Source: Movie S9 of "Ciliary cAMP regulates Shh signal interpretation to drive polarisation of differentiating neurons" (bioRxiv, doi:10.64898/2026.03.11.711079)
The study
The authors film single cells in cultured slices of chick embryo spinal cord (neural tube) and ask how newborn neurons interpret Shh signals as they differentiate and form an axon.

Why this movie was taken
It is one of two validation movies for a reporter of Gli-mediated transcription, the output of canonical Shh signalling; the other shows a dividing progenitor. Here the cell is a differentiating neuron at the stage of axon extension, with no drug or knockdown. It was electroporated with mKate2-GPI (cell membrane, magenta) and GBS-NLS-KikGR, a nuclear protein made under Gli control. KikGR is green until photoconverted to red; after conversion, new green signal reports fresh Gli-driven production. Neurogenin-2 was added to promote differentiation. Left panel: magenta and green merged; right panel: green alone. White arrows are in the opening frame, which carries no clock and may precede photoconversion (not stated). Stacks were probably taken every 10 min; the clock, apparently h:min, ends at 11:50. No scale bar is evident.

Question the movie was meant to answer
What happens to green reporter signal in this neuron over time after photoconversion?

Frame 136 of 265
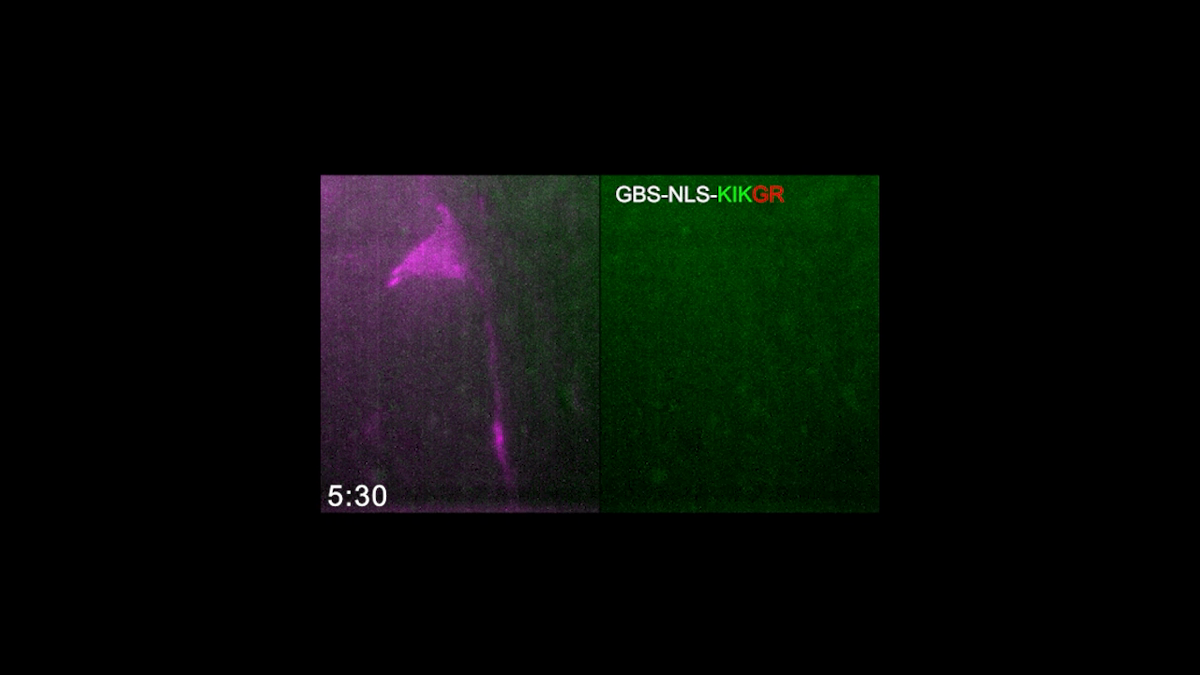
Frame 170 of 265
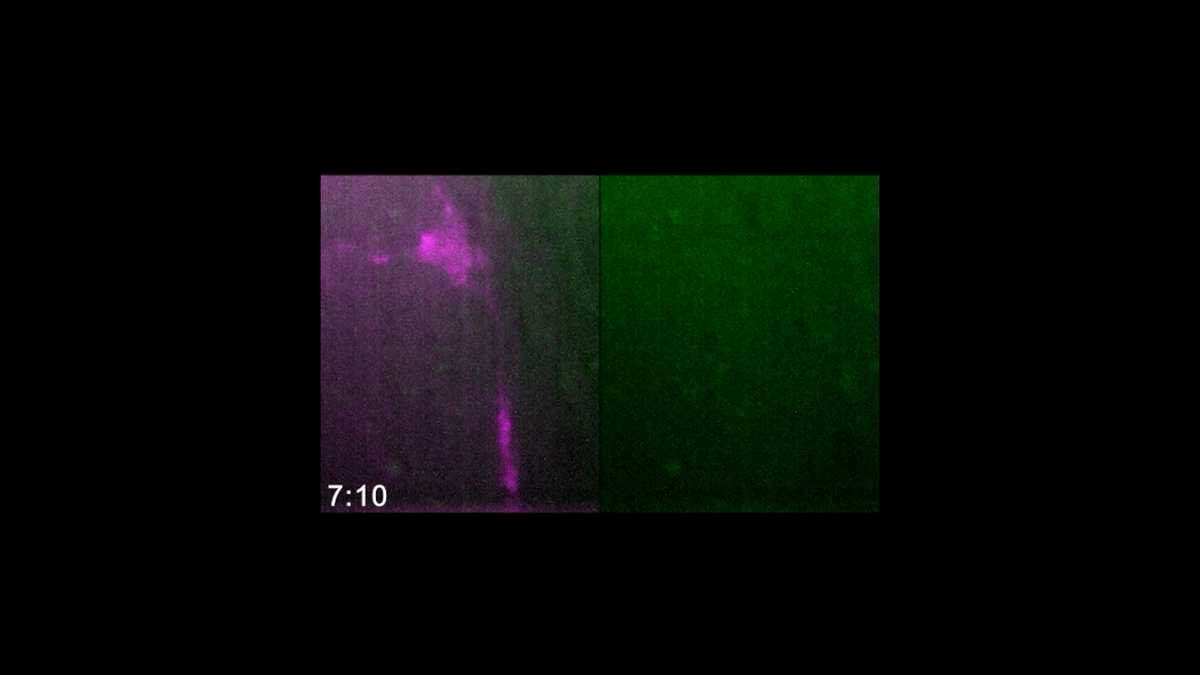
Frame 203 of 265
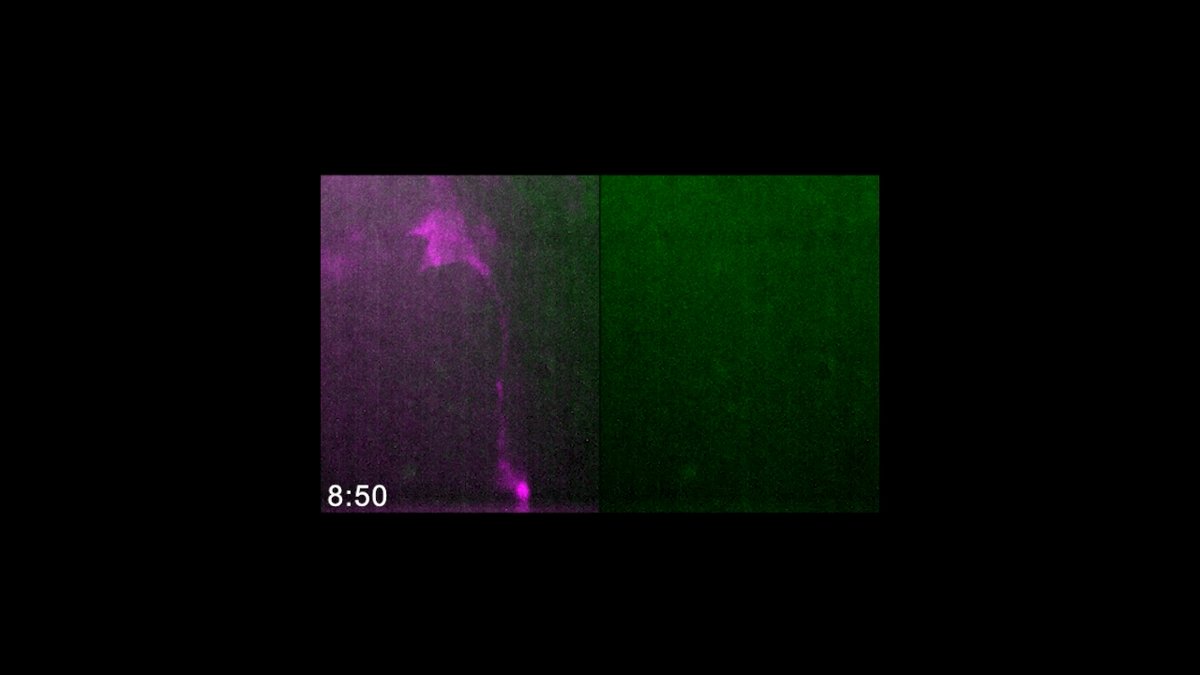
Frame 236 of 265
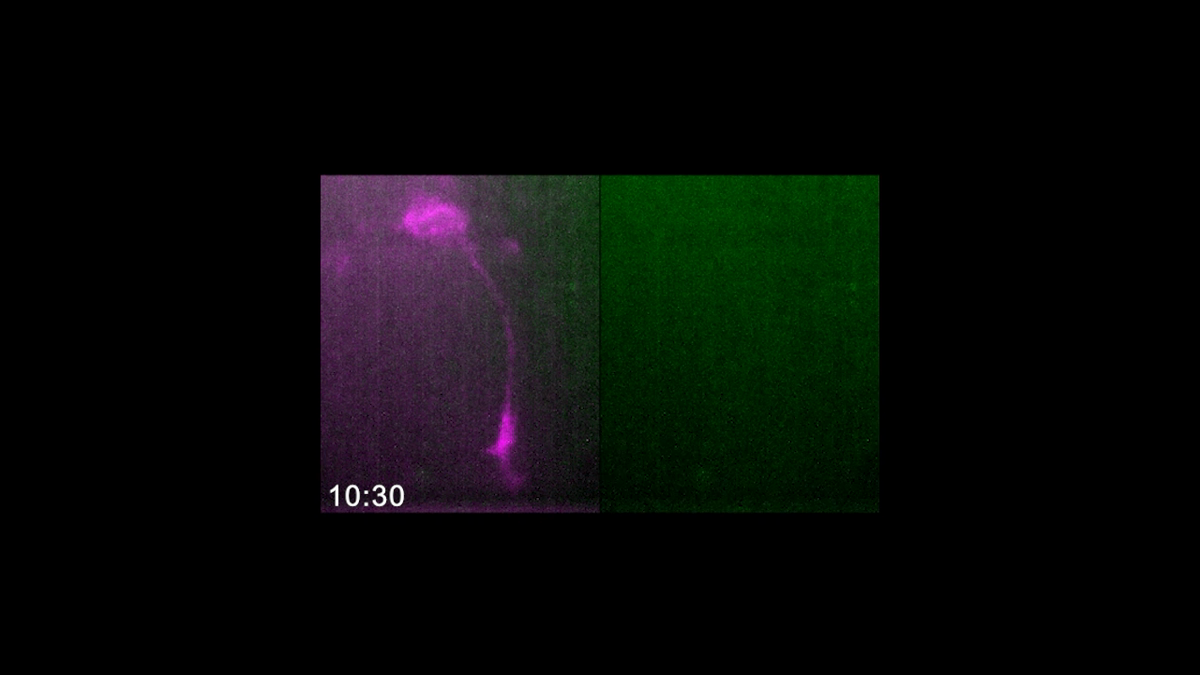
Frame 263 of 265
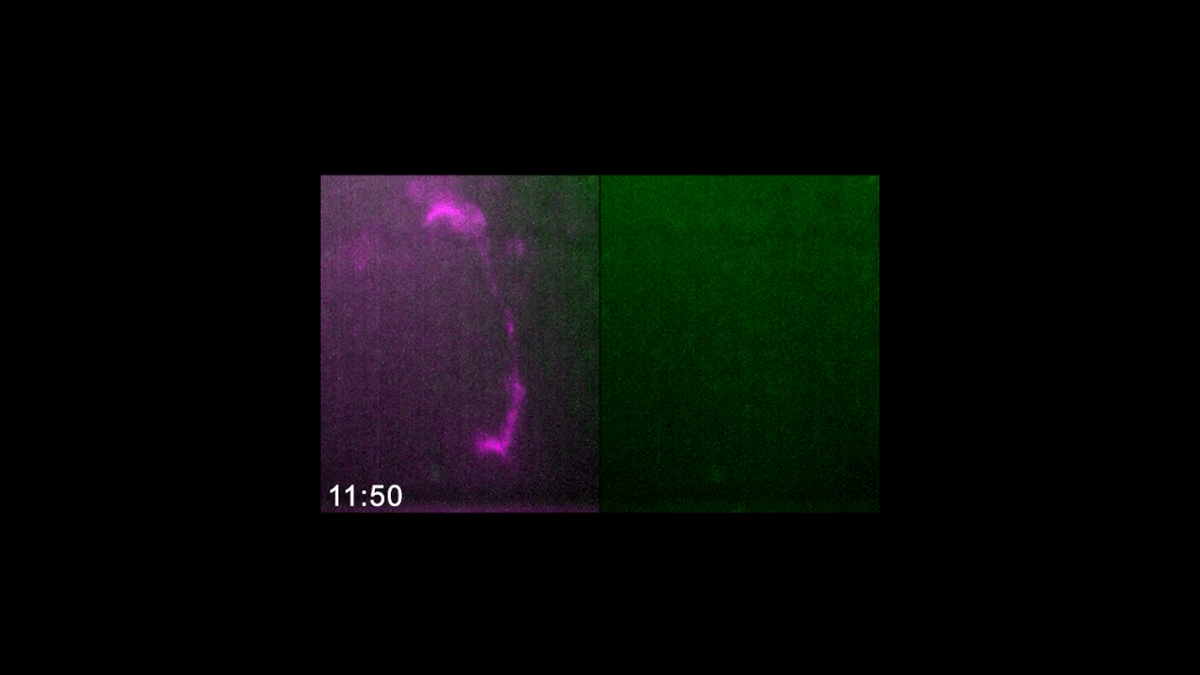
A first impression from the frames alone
The final sideways foot may be a growth cone re-founded at a persistent side-process site, not a bent tip. Seen: from about 9:30 a kinked or forked swelling sits behind the tip at roughly one level in the tissue. It carries a short process on the side facing the cell body's own side processes (clear at 10:30, 10:40 and 11:20). The slender segment beyond it is present to 11:20. At 11:50 that segment is no longer visible, and a bright foot projects to the same side from nearly the same level. Inference: instead of the whole tip bending, as note 11 suggested, the older side process may have taken over as the leading growth cone while the distal segment retracted. That would be turning by branch selection, a different mechanism from steering one growth cone. The notes did not link the side process to the later foot.

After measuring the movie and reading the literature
Axon end switches arms instead of bending sideways
In the last 30 minutes of this one movie a nerve fibre's end is forked, and its forward arm shrinks while its sideways arm brightens, so the final "foot" more likely comes from one arm replacing another than from the tip swinging round; this is ordinary growth-cone behaviour, and the movie stops too soon to say whether the fibre really turned.

First, the limits. This is one event in one cell, settled by three time points; the foot appears at the end of the movie, so whether it lasts cannot be tested, nor can the z-stacks or microtubule entry.

The first reader asked whether the sideways foot is a bent tip or a side process that took over. The still frames had skipped 11:30 and 11:40, and these are the informative ones. A swelling sits at nearly one level from 9:30 with a limb running beyond it. A thin left spike appears at 10:10-10:40 and disappears at 10:50-11:00; left protrusion returns from 11:10. At 11:30 the end is forked, at 11:40 the left side is a fan and the distal limb a stub, and at 11:50 only the left foot and a corner remain. Around the fork the downward peak falls while a separate leftward peak rises, both present at 11:40. From 11:30 to 11:50 the distal region loses 76% of its signal; the left region gains about 72% of that amount; the total changes by about 3%. A speck moves the other way, so drift is unlikely. A simple sweep is therefore the less likely reading, though a web joins the arms and sampling is every 10 min.

The larger reading is weaker. The side process is not persistent. By eye, the forked structure is close in length to this neuron's early growth cone, so it may lie within a growth cone. The left lobe was also strong at 11 of 24 time points from 0:00 to 3:50, with clear feet at 1:00 and 2:10, a form outlined in the authors' Fig S3B at 1 h; the axon did not turn then. In fairness to the reader, those feet kept a forward stub and the last one does not, and swellings near this level recur for hours.

Of five other movies, two (S12, S18) show a forked end with one arm regressing, but none gives a clean, lasting takeover: in S12 a neighbouring labelled process confuses the left arm, and in S18 the new leading arm later looks shorter again. S15 shows side protrusions without takeover.

The paper does not describe the exchange but reports transient shaft protrusions. In living chick spinal cord most commissural growth cones split at the floor plate and retract one branch. I judge this a correct, small observation of known growth-cone behaviour; its cause and any lasting re-founding are untested.

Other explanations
(a) Re-founding of a new growth cone at a persistent shaft site (first reader). For: swelling at one level, and bright spots also recur near y 440 at many time points from 5:20 to 8:30; no forward stub at 11:50. Against: the process vanishes at 10:50-11:00 and re-forms at varying height; by eye the whole structure (y about 415-488) is close in length to the early growth cone (about 425-490 at 1:50), so 'behind the tip' and 'inside the growth cone' cannot be separated. About 0.12.
(b) Whole tip sweeping round. Against: two peaks at 11:40, no single intermediate peak. For: 10 min gaps and the web between arms. About 0.08.
(c) Distal limb leaves the displayed plane while a side process grows independently. Against: graded shortening, near-constant total. For: no z data; left gain covers only 72% of distal loss. About 0.1.
(d) General retraction or decline late in a long recording, with the foot as a remnant. Compatible with the exchange and may be its cause; not excluded.
(e) Drift or splice: unlikely.

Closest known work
Nearest: PMC8248161 (opened, passages): live intact chick spinal cord; 80 +/- 2% of dI1 growth cones (116 axons, 4 embryos) transiently split while crossing the floor plate, one branch persists and grows straight, the other retracts; 16 +/- 8% (305 axons) split just before the rostral turn. Same: chick spinal axons, ex vivo, fork then loss of one arm. Differs: floor plate rather than an axon apparently short of it, and the persisting arm goes straight there. Left as new: only one unremarked instance in an earlier-stage axon.
PMC3549987 (opened): zebrafish motor axons bifurcate, and their collateral branches lasting over two hours were never seen to retract.
PMC2278142 (opened): zebrafish growth cones retract and redirect in vivo. Its reference list names Davenport 1999, 'Neuronal growth cone collapse triggers lateral extensions along trailing axons' (title only; not opened), the nearest match to re-founding behind the tip.
PMC3240471 (search text only): growth of one branch often accompanies retraction of others.

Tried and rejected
A second speck at upper right could not be tracked. Phase-correlation drift crashed and was not rerun. The kymograph shows a second swelling at y about 347-393 from 9:20 to 10:10 that fades as the lower one brightens, but travel between them was not shown. The automatic left-lobe search sometimes placed its pivot on the shaft rather than the fork, so its counts are only a guide. Events in the other movies were not measured. My first version overstated S12 and S18 as clean takeovers and said left gain about equals distal loss; both are corrected here.

